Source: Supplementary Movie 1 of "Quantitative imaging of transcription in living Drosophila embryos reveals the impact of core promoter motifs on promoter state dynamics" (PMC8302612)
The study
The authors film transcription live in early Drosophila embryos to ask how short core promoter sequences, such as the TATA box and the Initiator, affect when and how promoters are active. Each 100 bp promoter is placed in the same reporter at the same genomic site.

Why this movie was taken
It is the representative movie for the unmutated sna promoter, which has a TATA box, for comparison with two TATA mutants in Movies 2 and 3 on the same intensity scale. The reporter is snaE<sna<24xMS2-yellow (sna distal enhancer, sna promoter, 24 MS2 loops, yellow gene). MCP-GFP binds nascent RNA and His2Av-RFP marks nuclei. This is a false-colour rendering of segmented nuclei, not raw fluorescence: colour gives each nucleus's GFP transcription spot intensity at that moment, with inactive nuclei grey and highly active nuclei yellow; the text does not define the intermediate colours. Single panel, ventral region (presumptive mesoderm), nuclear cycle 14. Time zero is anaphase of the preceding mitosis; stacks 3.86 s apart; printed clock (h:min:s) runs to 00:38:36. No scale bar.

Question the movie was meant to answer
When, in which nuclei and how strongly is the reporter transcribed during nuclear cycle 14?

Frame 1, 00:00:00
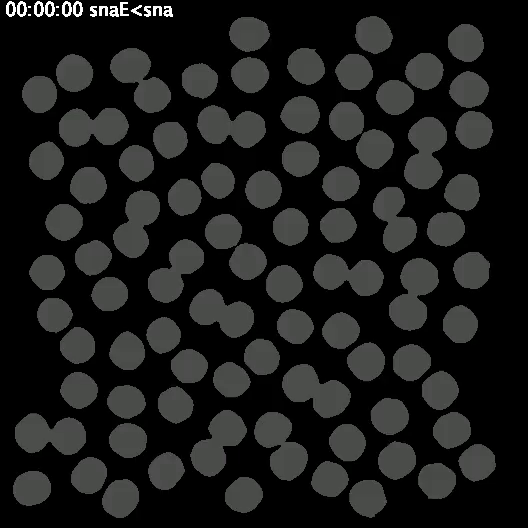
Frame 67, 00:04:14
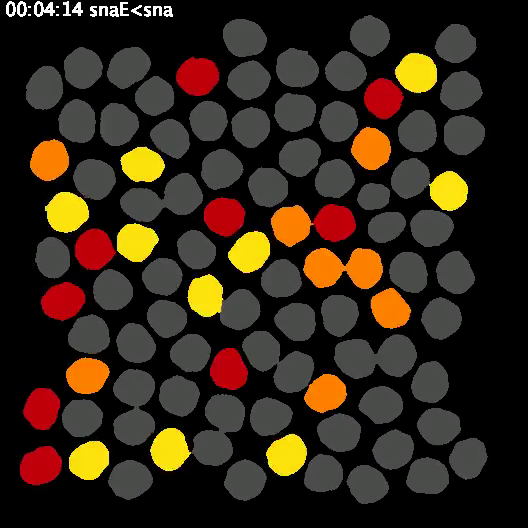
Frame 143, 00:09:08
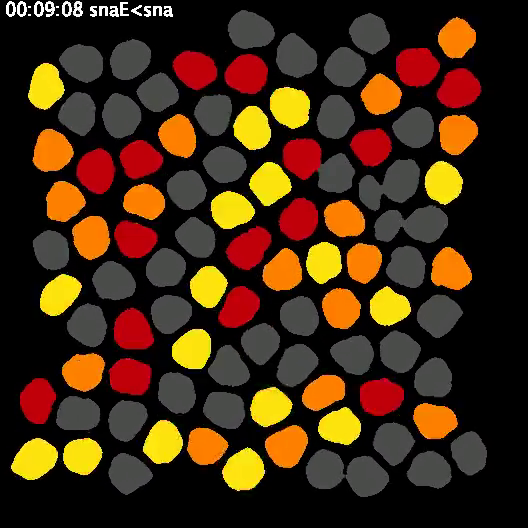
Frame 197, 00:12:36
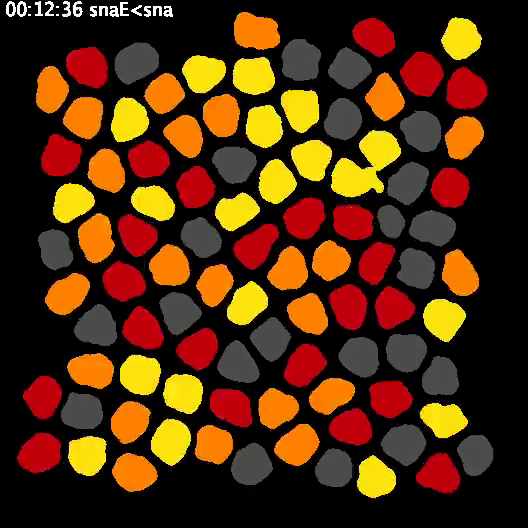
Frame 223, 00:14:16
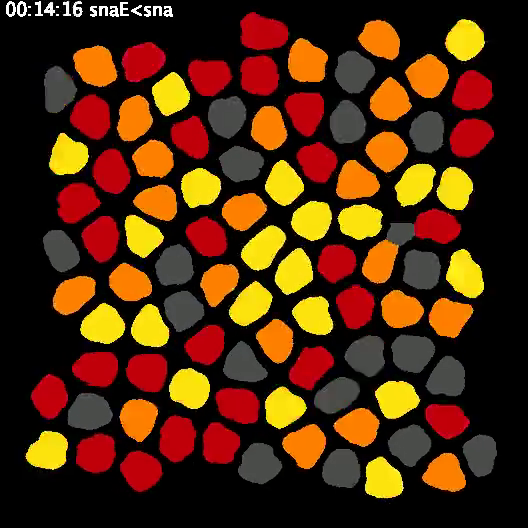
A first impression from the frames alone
Two adjacent nuclei, possibly sisters, shrink and disappear one after the other, as in nuclear fallout. Seen: two neighbouring nuclei lie joined in the first view and have near-normal size. From about 4:14 they look much smaller than all others. They stay small and mostly silent through 11:03, often bridged to a neighbour. One has no separate outline by about 13:07. The other is a shrinking fragment at 14:16 to 16:28 and is gone by 17:37. The notes treated the last stage as a mask fragment, but the shrinkage lasts many minutes and affects only this pair. Established: in syncytial embryos, nuclei damaged or failing in mitosis can leave the cortex and sink into the yolk. Inference: a faulty division 13, for example with a chromatin bridge, could have sent both daughters out of the imaged layer during cycle 14. Segmentation loss, merging with a neighbour, or nuclei that merely sit deeper are alternatives.

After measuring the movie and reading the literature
Adjacent nuclei shrink and vanish in pairs
In two of three colour-coded fly-embryo movies, one adjacent pair of nuclei starts slightly small, shrinks to about half normal size within minutes and then vanishes; this most likely is the known removal of faulty nuclei from the embryo surface, but depth and cause could not be tested.

Neither the depth of these nuclei nor their preceding mitosis can be seen in this movie, so sinking, sisterhood and cause are untested here. What can be seen is clear. A fly embryo in cycle 14 should keep an even carpet of nuclei at its surface, and 2 of 95 tracked nuclei drop out of it. They are neighbours, slightly small at the start, and grow until about frame 31. They then fall to 0.50 and 0.58 of the median area, while the next smallest nucleus is at 0.89. The upper loses its outline at about frames 189-207, the lower at about 267. By frame 171 surviving neighbours have moved from 53-56 to 36-37 px from the pair's centre. The late masks jump and are badly cut, and their brief colours may be neighbours' spots.

The same happens in 1 of 5 other movies opened: in Movie 2, 2 of 93 nuclei form a tight pair, reach about half size by frame 141 and are gone by 381. Movie 3 has none. Movie 4, filmed raw, holds one related event: a chromatin thread joins two nuclei at frames 27-41, and one of them then stays small and without a reporter spot. That case cuts both ways. The other bridged nucleus grew to near-normal size by eye, and the small one reached the image edge before any disappearance could be seen. It shows that a bridged division can precede a small, silent nucleus in these stocks, in one event; it does not show that a bridge removed the pair in Movie 1.

The best account is fallout of two nuclei after a faulty division 13. Sisterhood is inferred from mutual nearest neighbours at 32 px, where 40 px is typical, and from their parallel decline, but another, healthy pair is just as close. Silence is weak evidence, since about a tenth of the other nuclei also switch on late. A deeper nucleus hidden by 2D projection remains possible.

The passages, Figs 1 and 3, and Supplementary Fig. 2 do not mention it; Fig. 4 and Supplementary Fig. 4 were not viewed. Two masks in 95 should matter little to the paper's results.

The process is known. Bridges and fallout are reported in mof embryos, with negligible fallout in controls, and mass fallout was filmed after Btsz depletion. What is left as new is a timed size record of two pairs. The deciding test is the raw red z-stack of Movies 1 and 2 from metaphase 13.

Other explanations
1. Pure segmentation artefact: about 7%. For: late masks are cut straight, jump in size and fuse with neighbours; masks come from 2D thresholding and watershed with manual correction. Against: smooth shrinkage starts while the masks were separate, in 2 of 95 nuclei, and repeats in Movie 2.
2. Nuclei still present but deeper or hidden in the maximum projection: about 11%. For: the masks carry no depth. Against: neighbours close in. It grades into fallout and only z-data can separate them.
3. Fusion with neighbouring nuclei: about 2%. For: masks merge. Against: a tracked study saw no interphase fusions. Neighbour area after the merge was looked at, not measured.
4. Two unrelated neighbours failing together: about a third if the loss is real. For: sisterhood is not observed, and the spacing is not unique (another pair is at 32.1 px). Against: both start small and shrink in step, in 2 of 2 vanishing pairs.

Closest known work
Nearest, PMC3566930 (opened): embryos of mof heterozygous mothers have chromatid bridges and abnormal nuclei eliminated by fallout, reduced when Chk2 is lowered; control fallout is called negligible. Same: loss of abnormal nuclei from the cortex. Differs: mutant, fixed embryos, no time course or reporter.
PMC10153138 (opened): Btsz RNAi causes spindle collisions and massive fallout filmed with Histone-GFP. Same: live loss. Differs: mass loss, depletion, other cause.
PMC5374399 (opened): live nuclear tracking; no chromosome collisions in wild type (1015 nuclei, 3 embryos) and no interphase fusions.
PMC4958276 (Smc5/6; listing only): chromosome instability in early embryos.
Chk2-dependent removal with mRNA retention is a lead from memory, not opened.
Left as new: only the minute-by-minute size record of two such pairs in reporter embryos.

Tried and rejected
Silence as independent evidence: weak in Movie 1, because 10.8% of other nuclei also first light after frame 197; uninformative in Movie 2, where most nuclei are grey early, and the pair's colour was not measured there.
The pair as the uniquely tightest in the field: wrong, another pair is at 32.1 px.
Pure mask artefact: unlikely from a check and the Movie 2 repeat.
Undersized objects in Movies 4, 5 and 7 in the automatic screen within about 30 px of the frame edge or under the label: treated as edge effects, not inspected. The Movie 4 nucleus was kept because it was seen whole first.
Late small masks in Movie 1 (after about frame 400): put down to over-splitting of lobed nuclei by my watershed; not inspected one by one.

